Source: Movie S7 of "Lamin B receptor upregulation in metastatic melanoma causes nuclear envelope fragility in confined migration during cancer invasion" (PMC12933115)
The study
The authors squeeze cultured human cells to a set height in a confinement device, film their nuclei live, and test which nuclear envelope components and lipid pathways affect how the envelope withstands confinement.

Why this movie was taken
It is part of the tests of cholesterol. 1205Lu malignant melanoma cells were treated with vehicle (DMSO, left panel) or 20 µM simvastatin (right panel), a drug that targets HMG CoA reductase in the cholesterol synthesis pathway. Both express mCherry-NLS (inverted grayscale, so darker means more signal), a soluble nuclear protein that enters the cytoplasm if the envelope leaks, and GFP-cGas (green), a soluble cytosolic protein that binds DNA exposed to the cytosol and then forms bright foci. Confocal images before and after confinement to 3 µm (the movie caption prints 3mm, evidently a typo); confined frames are labelled "Confined". Any arrow was added by the authors to mark a cGas focus. One frame every 120 s, printed clock 0 to 54 min. Scale bar 10 µm.

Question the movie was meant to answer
Does simvastatin treatment change how the nucleus and its envelope respond to confinement, and if so, how?

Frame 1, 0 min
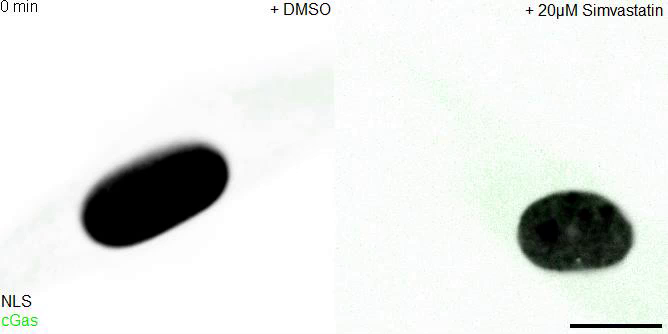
Two melanoma cells are still unconfined, and in both the nuclear envelope is keeping nucleus and cytoplasm separate. The envelope is a double membrane continuous with the ER, perforated by pores and backed by the lamina. Importins carry mCherry-NLS in through the pores faster than it escapes, so the reporter is concentrated in both nuclei and almost absent from the surrounding cytoplasm. GFP-cGas lies faint and diffuse along the spread cell bodies, with no clear focus at either nuclear rim, so there is no sign of DNA exposed to the cytosol. A tiny pale spot near one edge of the simvastatin nucleus is too ambiguous to call.

Both nuclei have smooth, oval outlines without blebs. The treated one is shorter, and its denser internal patches are probably nucleoli; the control's signal is saturated, hiding any such structure. With one cell per condition, these differences may reflect expression level and cell-to-cell variation rather than the drug.

Squeezing to 3 µm should flatten the nucleus, raise its internal pressure and stretch its envelope. Simvastatin blocks mevalonate production, lowering cholesterol synthesis but also protein prenylation, including that of lamins and Rho GTPases. The test is whether the treated envelope then blebs, leaks NLS or exposes DNA differently.

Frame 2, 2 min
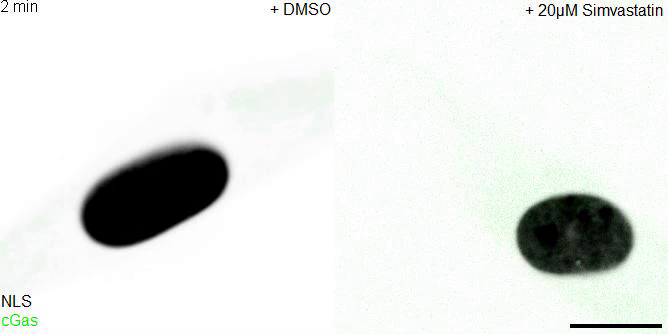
Both cells are still unconfined, and their envelopes keep holding the nuclear and cytosolic compartments apart. mCherry-NLS stays concentrated in each nucleus with no rise in the surrounding cytoplasm, and GFP-cGas remains diffuse with no new focus at either rim. Neither nucleus blebs or measurably changes size. The simvastatin nucleus shifts only slightly, carrying its internal dense patches along in the same arrangement, so this is probably minor cell or stage movement.

The small pale spot near that nucleus's edge persists and moves with it, which makes it more likely a real nuclear structure than noise. It could be a small region that excludes NLS, such as an envelope infolding or a nuclear body, but a faint pre-existing cGas accumulation cannot be ruled out. Because it precedes confinement, it should not later be counted as a squeeze-induced rupture. In this cell, then, simvastatin alone has not caused a detectable NLS leak over these two minutes.

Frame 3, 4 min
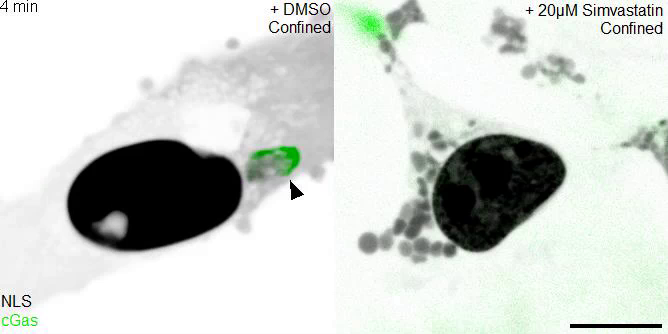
Confinement to 3 µm has now flattened both nuclei, spreading each by roughly 50% in projected area, and the control envelope has failed. mCherry-NLS has entered the control cytoplasm, strongest on the side of the ruptured pole and still faint at the far end, as if it is spreading from a recent breach. GFP-cGas has partly coated a body just beyond that pole (arrowhead), so DNA there is exposed to cytosol. This body is probably chromatin herniated through a ruptured bleb, though a collapsed micronucleus is possible; the rupture itself fell between frames. The main nucleus still holds most of its NLS, so the breach is probably local. The pale pocket inside it may be an infolding.

The simvastatin nucleus has changed from oval to a rounded triangle, but it keeps a smooth rim and high NLS, with no cGas focus. The strong cGas signal lies away from it, toward a cell process. Round bodies beside it, probably plasma-membrane blebs or vesicles, hold far more mCherry than the barely labelled cytoplasm around them. None was visible before the squeeze, so some NLS has probably left this nucleus too, and its envelope may not have stayed fully sealed. Different display scaling prevents comparing leak size.

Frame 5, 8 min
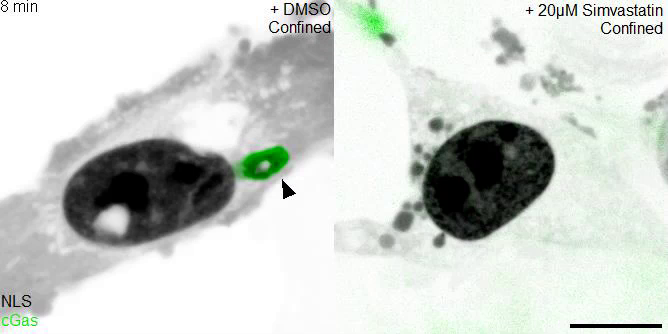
The control envelope is still leaking: its nucleus goes on losing mCherry-NLS while the far end of the cytoplasm keeps gaining it, so efflux is outrunning import and any repair. Bleaching alone would not raise the cytoplasmic signal. With the nucleus no longer saturated, NLS-rich patches, probably nucleoli, and a crease near the ruptured pole become visible. The cell surface reacts too: NLS-filled blebs crowd one margin by 6 min, then largely flatten back by 8 min.

GFP-cGas, patchy on the extruded body at 4 min, coats nearly all of it by 6 min and by 8 min forms a bright ring around a pale centre, with a faint extension reaching the nuclear pole. That bridge favours chromatin herniated from the nucleus over a separate micronucleus. cGas has not spread through the main nucleus, probably because it is captured by the DNA it meets first.

The simvastatin nucleus relaxes from a rounded triangle toward an oval, with its NLS-rich patches intact and no cGas focus at its rim. It is not perfectly tight: its nucleoplasm pales by about 6% as faint NLS rises in the cytoplasm around it. Many neighbouring bodies disappear in the same minutes, so some of that NLS may come from blebs emptying back into the cell, and some from a small leak.

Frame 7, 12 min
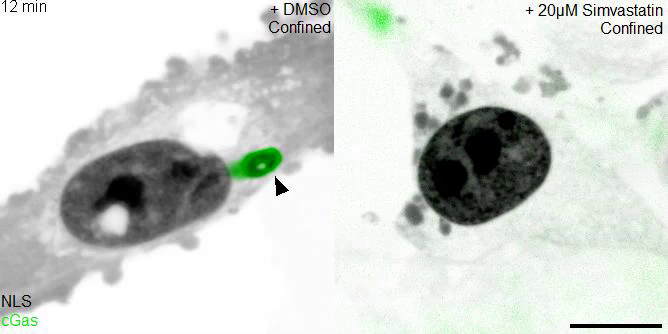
The control envelope has not resealed effectively: its nucleus keeps losing mCherry-NLS, paling steadily while its nucleoli-like patches stay dark, as if they bind the reporter. In the cytoplasm, NLS still rises slightly at the end far from the breach while it falls slightly on the breach side, so leaked protein is evening out across the cell. Efflux may be slowing as the compartments approach balance, with some bleaching possible. GFP-cGas thickens along the neck joining the herniated body to the nuclear pole, and the body's pale centre shrinks, so cGas is probably reaching more exposed chromatin, though compaction could contribute.

The control cell's blebbing, down to a few blebs at 10 min, surges again along both margins by 12 min. The blebs contain leaked NLS, marking them as cytosol-filled. In other confined cells, nuclear stretch activates cPLA2 and myosin II contractility; that could drive this blebbing, but myosin is not imaged here.

The simvastatin nucleus rounds further as its flattened side bulges out, and it has slid about 3 µm since 4 min past bodies that stay put outside the cell. It retains most of its NLS without a cGas focus, paling slightly while cytoplasmic NLS stays faint. Its neighbouring blebs or vesicles rearrange, so surface activity continues without a visible nuclear rupture.

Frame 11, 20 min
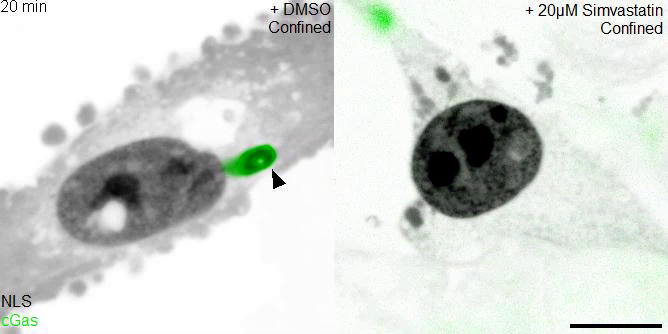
The control envelope still shows no effective repair. Its nucleus keeps paling slowly and its nucleolus-like patches lose contrast, so these may be giving up bound mCherry-NLS too. The cytoplasm now pales almost as fast as the nucleus, which fits a leak near balance plus bleaching. GFP-cGas stays on the herniated body and its neck with little change in size or shape, so most accessible DNA there is probably already bound and further extrusion has stalled.

The control cell's surface is more active than its nucleus: blebs turn over between frames, and some become large and round, a few looking detached, though their necks may be out of focus. Repeated cortical detachment under pressure is the likely cause.

The simvastatin nucleus becomes almost round, suggesting tension is evening out around an intact rim. It pales by about 8% while cytoplasmic NLS edges up slightly, so a slow leak may contribute as well as bleaching. An internal NLS-poor patch becomes more distinct, perhaps an envelope indentation, but no cGas collects there. Most neighbouring blebs shrink or fade by 18 min.

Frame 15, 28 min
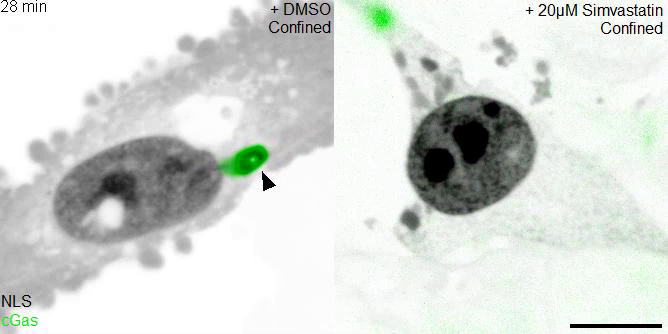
The two nuclei have settled into different slow states under constant squeeze. In the control, the envelope still has not recovered its barrier: mCherry-NLS stays high in the cytoplasm and the nucleus pales only slowly, its nucleolus-like patches along with it, as expected near balance with some bleaching. Effective resealing should let import refill the nucleus, and that is not seen. The cGas-coated hernia keeps its neck but shortens by about a tenth, so extrusion has stopped; the chromatin may be compacting or partly retracting, though a tilt would look similar. Plasma-membrane blebs keep turning over, more slowly toward 28 min, so the cell's cortex is still active.

The simvastatin nucleus drifts a little but holds its rounded shape and smooth rim, and it keeps most of its NLS. It pales by about 10%, no more slowly than the control, while its faint cytoplasmic NLS stays level; bleaching with a slow leak would fit both. No cGas gathers at its rim or pale patch, though weak cGas signal nearby makes that absence less conclusive. NLS-containing bodies toward the cell process rearrange and partly reappear without cGas. They hold more NLS than the cytoplasm around them, so they look like membrane-bound pockets of leaked NLS rather than exposed chromatin or freely connected blebs.

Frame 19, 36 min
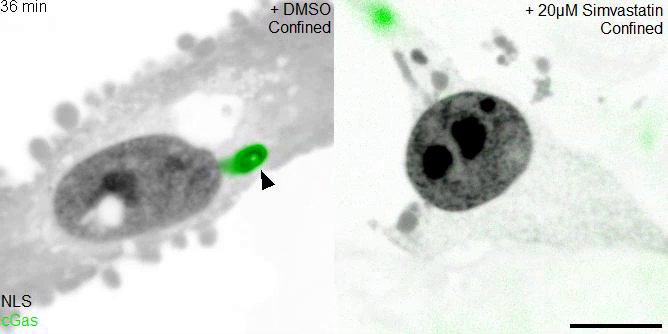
Both cells remain in the states they had reached, which suggests that steady confinement is no longer driving fresh damage. The control envelope shows no functional repair: mCherry-NLS stays high in the cytoplasm and the nucleus does not refill, so import still cannot outpace the leak. The cGas-coated hernia and its neck barely change, so chromatin is neither spilling further nor clearly being drawn back. The control's visible activity is at its surface, and even there it is brief: blebs hold almost still until one on its margin swells markedly by 34 min, with small changes in a few others.

The simvastatin nucleus keeps its smooth outline and NLS-rich patches, paling more slowly than before. Nearby cytoplasm does not gain NLS and even thins toward the process, which argues against a new leak. Its NLS-poor patch becomes less distinct, perhaps as a shallow indentation relaxes, and no cGas focus forms. Beside it, one NLS-containing body draws out into a rod, and another pales abruptly at 36 min, probably by deforming, emptying or leaving focus.

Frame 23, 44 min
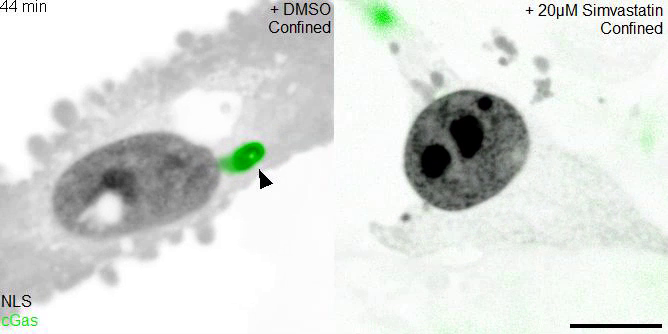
The nuclear outcome is unchanged in both cells, while surface activity winds down. In the control, leaked mCherry-NLS remains throughout the cytoplasm, the nucleus does not refill, and the cGas-coated hernia keeps its shape and neck. The barrier is therefore still not restored 40 minutes after rupture, and the exposed chromatin remains accessible. Its marginal blebs now largely hold their positions, with only modest shrinkage, so the cortex is probably less contractile or has reassembled beneath them.

The simvastatin nucleus keeps its NLS, smooth rim and dense patches without a cGas focus. Around it, one NLS-containing body is gone by 38 min, another near the opposite rim collapses by 40 min and leaves a small spot, and the rod fades and shortens to a dot by 44 min. These are probably blebs or membrane tubes emptying, retracting or leaving focus. The cluster farther from the nucleus barely changes, so it may be detached cell fragments rather than active blebs.

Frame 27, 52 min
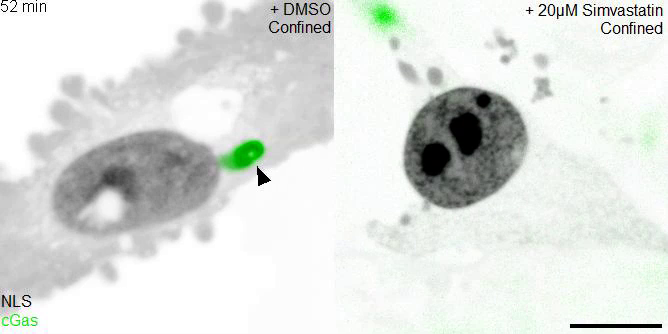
Neither nucleus changes its outcome late in the squeeze. The control envelope still has not regained its barrier 48 minutes after rupture was first seen: mCherry-NLS remains in the cytoplasm without refilling the nucleus, and cGas stays on the herniated chromatin and its neck. The simvastatin nucleus keeps its smooth rim and strong NLS signal without a cGas focus. Its faint cytoplasmic NLS now fades faster than the nucleus does, so import is probably keeping ahead of any remaining leak. In this pair, the treated envelope better avoids large leakage and DNA exposure. Altered membrane lipids could contribute, but reduced prenylation or cell-to-cell variation could too, and one cell each cannot separate these.

The cell surfaces can still change. After a quiet spell, the control pushes out a new NLS-containing bleb beside an older one by 50 min, and both then hold their shape to 52 min. Beside the simvastatin nucleus, a faint patch resolves into a distinct elongated body by 48 min. The more distant cluster thins and curves from 50 min, so it is not entirely static, though focus could contribute.

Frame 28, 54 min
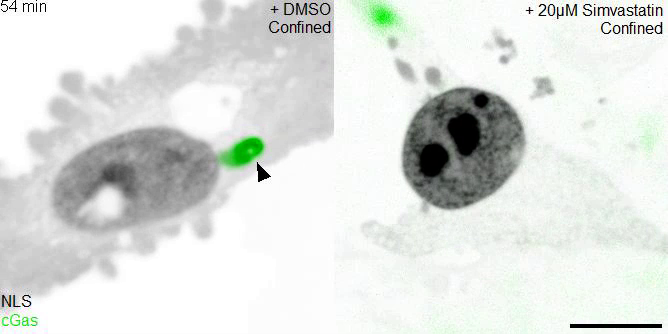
The two nuclei end the squeeze as they have been for most of it: one with a persistently failed barrier, the other without a visible rupture. In the control, mCherry-NLS still fills the cytoplasm and the nucleus does not refill, so import still cannot offset the leak. cGas stays on the herniated chromatin and its neck, which shift slightly along with the nuclear pole, as expected if they remain attached. The marginal blebs barely change.

The simvastatin nucleus drifts slightly but keeps its smooth rim, NLS and dense patches, with no cGas focus. Around it, one NLS-containing body beside the distant cluster disappears and another below the nucleus fades, probably by emptying, retracting or leaving focus.

This pair fits simvastatin helping the envelope withstand confinement without a large breach. Faster repair is not excluded: the treated cytoplasm gained faint NLS early in the squeeze and later lost it faster than the nucleus did, as a small leak that closed would. The mechanism, and whether the effect is general, would need more cells and a mevalonate or cholesterol rescue.

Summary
The nuclear envelope separates chromatin and imported mCherry-NLS from the cytosol. At 0–2 min, both unconfined nuclei maintained that barrier. At 4 min, the first confined frame, both had flattened, each spreading by about half in projected area. The control had ruptured: NLS was entering its cytoplasm, strongest near the ruptured pole, and cGas marked DNA just beyond that pole. NLS reached the far end of the cell over the next 8 min. By 8 min, cGas coated most of the extruded body and a bridge to the nucleus, favouring herniated chromatin over a micronucleus. The nucleus lost NLS, quickly at first and then slowly in step with the cytoplasm, and never refilled, so import did not restore the barrier by 54 min. The exposed chromatin shortened by about 15% but kept its cGas. The control cell also blebbed, conspicuously by 6 min and most actively from about 12 to 24 min, then quietly apart from bursts near 34 and 50 min.

The simvastatin nucleus rounded up by 20 min and kept a smooth rim, strong NLS and no visible rim cGas focus. It was not perfectly tight: faint NLS rose in its cytoplasm from 4 to about 16–20 min as the nucleus paled. From about 36 min the cytoplasm faded faster than the nucleus, as if import was ahead of any leak.

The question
This movie answers partly. Comparing 0, 8 and 54 min shows different outcomes: the control envelope failed, with a sustained NLS leak and cGas-bound DNA, while the treated envelope showed no large sustained leak or rim focus. In this pair, simvastatin is therefore associated with less severe envelope failure. NLS outside the treated nucleus from the first confined frame means a small or brief breach is likely enough that resisting rupture and resealing early cannot be separated. Different display scaling and weak nearby cGas limit the comparison. One cell per condition cannot establish a drug effect or attribute it to cholesterol, because simvastatin also reduces prenylation, including processing of lamin A [PMC6365888].

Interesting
1. The nuclei spread about equally at first, by roughly 50% at 4 min. The treated one then reached about 60% by 12 min, while the control's outline fell back to about 35%. Its envelope may have more spare membrane, or leakage may have relieved the control. Confidence is low, as saturation enlarges the control's outline at 0 and 4 min. Three-dimensional volume and envelope-tension measurements would test this.

2. Bodies around the treated nucleus are darker in NLS than its cytoplasm, so they may not be simple cytosol-filled blebs. They could have trapped an early leak, or be lysosomes or nuclear fragments; many vanish as cytoplasmic NLS rises, which fits some emptying into the cell. Similar NLS-rich bodies surround a cyclodextrin-treated cell in the companion Movie S6. Confidence is moderate for the enrichment and low for identity. Faster imaging with plasma-membrane, lysosome and lamin markers would help.

3. The control's intranuclear pocket stays paler than most of its NLS-filled cytoplasm, arguing against my open-infolding idea. A vacuole pressing into the nucleus is possible. Confidence is moderate that it excludes NLS and low for identity. Membrane dyes and z-stacks would decide.

